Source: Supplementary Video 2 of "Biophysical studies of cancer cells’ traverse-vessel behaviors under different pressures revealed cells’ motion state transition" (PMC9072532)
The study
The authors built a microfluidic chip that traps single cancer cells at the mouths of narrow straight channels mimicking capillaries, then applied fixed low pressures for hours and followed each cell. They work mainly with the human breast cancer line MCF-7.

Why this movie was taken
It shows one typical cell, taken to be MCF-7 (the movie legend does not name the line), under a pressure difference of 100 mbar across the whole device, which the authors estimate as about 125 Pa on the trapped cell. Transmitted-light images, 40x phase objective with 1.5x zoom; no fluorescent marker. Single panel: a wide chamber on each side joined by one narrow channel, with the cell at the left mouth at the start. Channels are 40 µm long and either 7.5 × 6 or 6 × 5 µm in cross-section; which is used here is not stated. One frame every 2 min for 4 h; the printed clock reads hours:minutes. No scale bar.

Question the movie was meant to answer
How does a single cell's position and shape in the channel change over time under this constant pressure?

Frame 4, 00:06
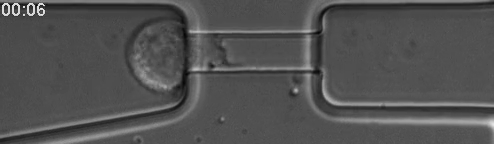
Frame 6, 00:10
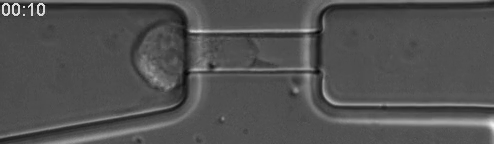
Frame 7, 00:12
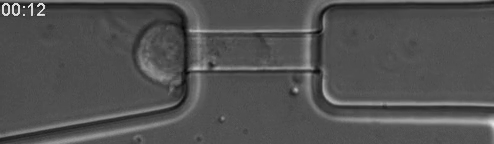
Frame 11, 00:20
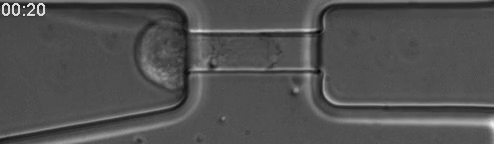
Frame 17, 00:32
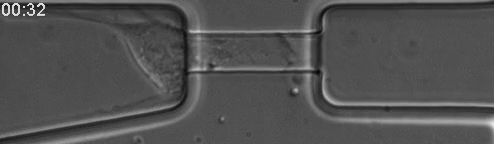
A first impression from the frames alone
Thin strands reach about 20 µm upstream within minutes, against the push, before the body spreads. Seen: faint strands are about 10 µm long at 00:12 and about 20 µm at 00:14. They form a continuous strip by 00:18, and the body is drawn into it from about 00:24. The implied extension of several µm per minute is fast for ordinary lamellar spreading of an epithelial tumour cell just out of suspension. Established: detached breast carcinoma cells can form long microtubule-based microtentacles that aid reattachment. Inference: the strands could be microtentacles, filopodia, membrane tethers left during arrival and only now coming into focus, or a process of an unseen upstream cell, since a second body later uses the same wall. Each reading changes what starts the anchorage.

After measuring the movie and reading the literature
Trapped tumour cell quickly extends a process upstream
About ten minutes into the recording, one cancer cell pushed against a narrow channel throws a thin, ragged process 14-23 µm back along the chamber wall, at a speed that ordinary early cell spreading can reach, so special tentacles are not needed to explain it.

What cannot be tested here comes first: there is no membrane, actin or tubulin label, no z-stack, and one frame every 2 min. Ownership and cell structure are inferences from one event, seen in 1 of 2 cells.

The event itself is real. Nothing lies along the upper wall in the first five frames. At 00:10 a weak signal appears only beside the trapped cell, whichever baseline is used. Its tip then moves away from the cell, to about 10 µm at 00:12 and 21 µm at 00:14, and stops near 23 µm. Sharpness of fixed landmarks is flat across onset and drift is under a pixel in sampled frames. Lengths use the paper's scale bar, which conflicts with the stated channel width; if the width is right, lengths fall by about a third.

For three frames the outline is ragged and forked, then it becomes one smooth line. The cell body is drawn in from 00:26, and at 00:58-01:12 the process withdraws into the cell as crumpled remnants. I read this as a ruffling lamella spreading along the wall corner and then pulled into a tapered process (about 65%). I had taken darkening between line and wall as proof of a sheet; a further test shows a dark fringe travelling beside the bright line and later vanishing, so a narrow ribbon fits as well.

The speed, 3-6 µm/min, needs no special organelle. Spreading fibroblasts reach 20 µm/min in their first phase, and fibroblasts and several cancer lines have a fast 5-20 min phase, often lopsided with concave edges. Microtentacles or leading filopodia remain possible (about 15%). Another cell is a real rival for part of the strip: at 00:26 a separate band enters at the left edge, its near end moves downstream, and the gap closes at 00:32; a second body follows at 01:44. The early growth, from the trapped cell outward, argues against it for the first 15 minutes. 'Against the push' should be softened, because the cell plugs its own channel.

Supplementary Video 1, at twice the pressure, shows only a brief blebby outgrowth to the same corner. The paper shows this cell in Fig 1F, cropped, and draws upstream adhesion in Figs 3A and 6C; Figs 2, 4 and 5 plot only front positions and statistics. Its front trace slows near 12 min, which is suggestive in one cell and no more. This is most likely ordinary early spreading in an unusual setting.

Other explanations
Filopodia or microtentacles leading, with or without later filling: about 15%. For: two strand-like lines at 00:12, fast growth, no proof of a sheet. Microtentacles are scored in suspended breast tumour cells as protrusions longer than the cell radius. Against: broad, forked, ruffle-like outline at 00:12-00:16; cell already in contact with surfaces. Not separable at 2 min without markers.
Process of another cell, or a thread delivered by flow: about 12% for the early strip. For: at 00:26 a separate band appears at the left edge (x 0-23) with a gap at noise to x about 50; its near end moves downstream to about x 40 by 00:30 and the gap closes at 00:32; a second body uses this wall from 01:44. Against: the early strip advanced away from the trapped cell at 00:10-00:14 while the visible left wall was at noise until 00:24, and it retracted into this cell. For the part left of x about 50 after 00:26, another cell is about as likely as this one.
Arrival tether or old strand coming into focus: about 6%. Against: flat sharpness across onset, progressive advance. An out-of-focus strand cannot be excluded without z-stacks.
Imaging artefact: under 2%; 18 grey levels over noise of 0.6, persisting about 45 min.

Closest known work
PMC6310885 (opened, passages) is nearest: fast 5-20 min spreading, isotropic or anisotropic with concave edges, in fibroblasts and cancer lines HT1080, A549, PC-3. Same timing and form; no trapping or pressure, not MCF-7. PMC2581916 (opened, passages): fibroblast edge velocities, up to 20 µm/min early, -2 to 4 late; same speed range, no wall or load. PMC2363138 (opened, passages): colon cancer cells arrest and spread in 10-30 min under shear; no upstream process in the passages returned. PMC4467435 (opened, passages): microtentacles in suspended breast tumour cells; the first reader's idea. PMC9072532 (opened, source): adhesion transition, process not described. Left as new: only the setting and geometry, in one cell. Abstracts only: PMC3979133, PMC10569302.

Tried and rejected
Drift, focus change at onset, noise. My first claim that the ground between strand and wall darkens steadily and proves a sheet: withdrawn after the row-profile test. Not usable and not relied on: lower-wall band and channel kymograph, thresholded channel front, automatic cell edge after 00:30. Abstract searches for upstream protrusion by arrested tumour cells gave no direct match; limited search, not proof of absence.

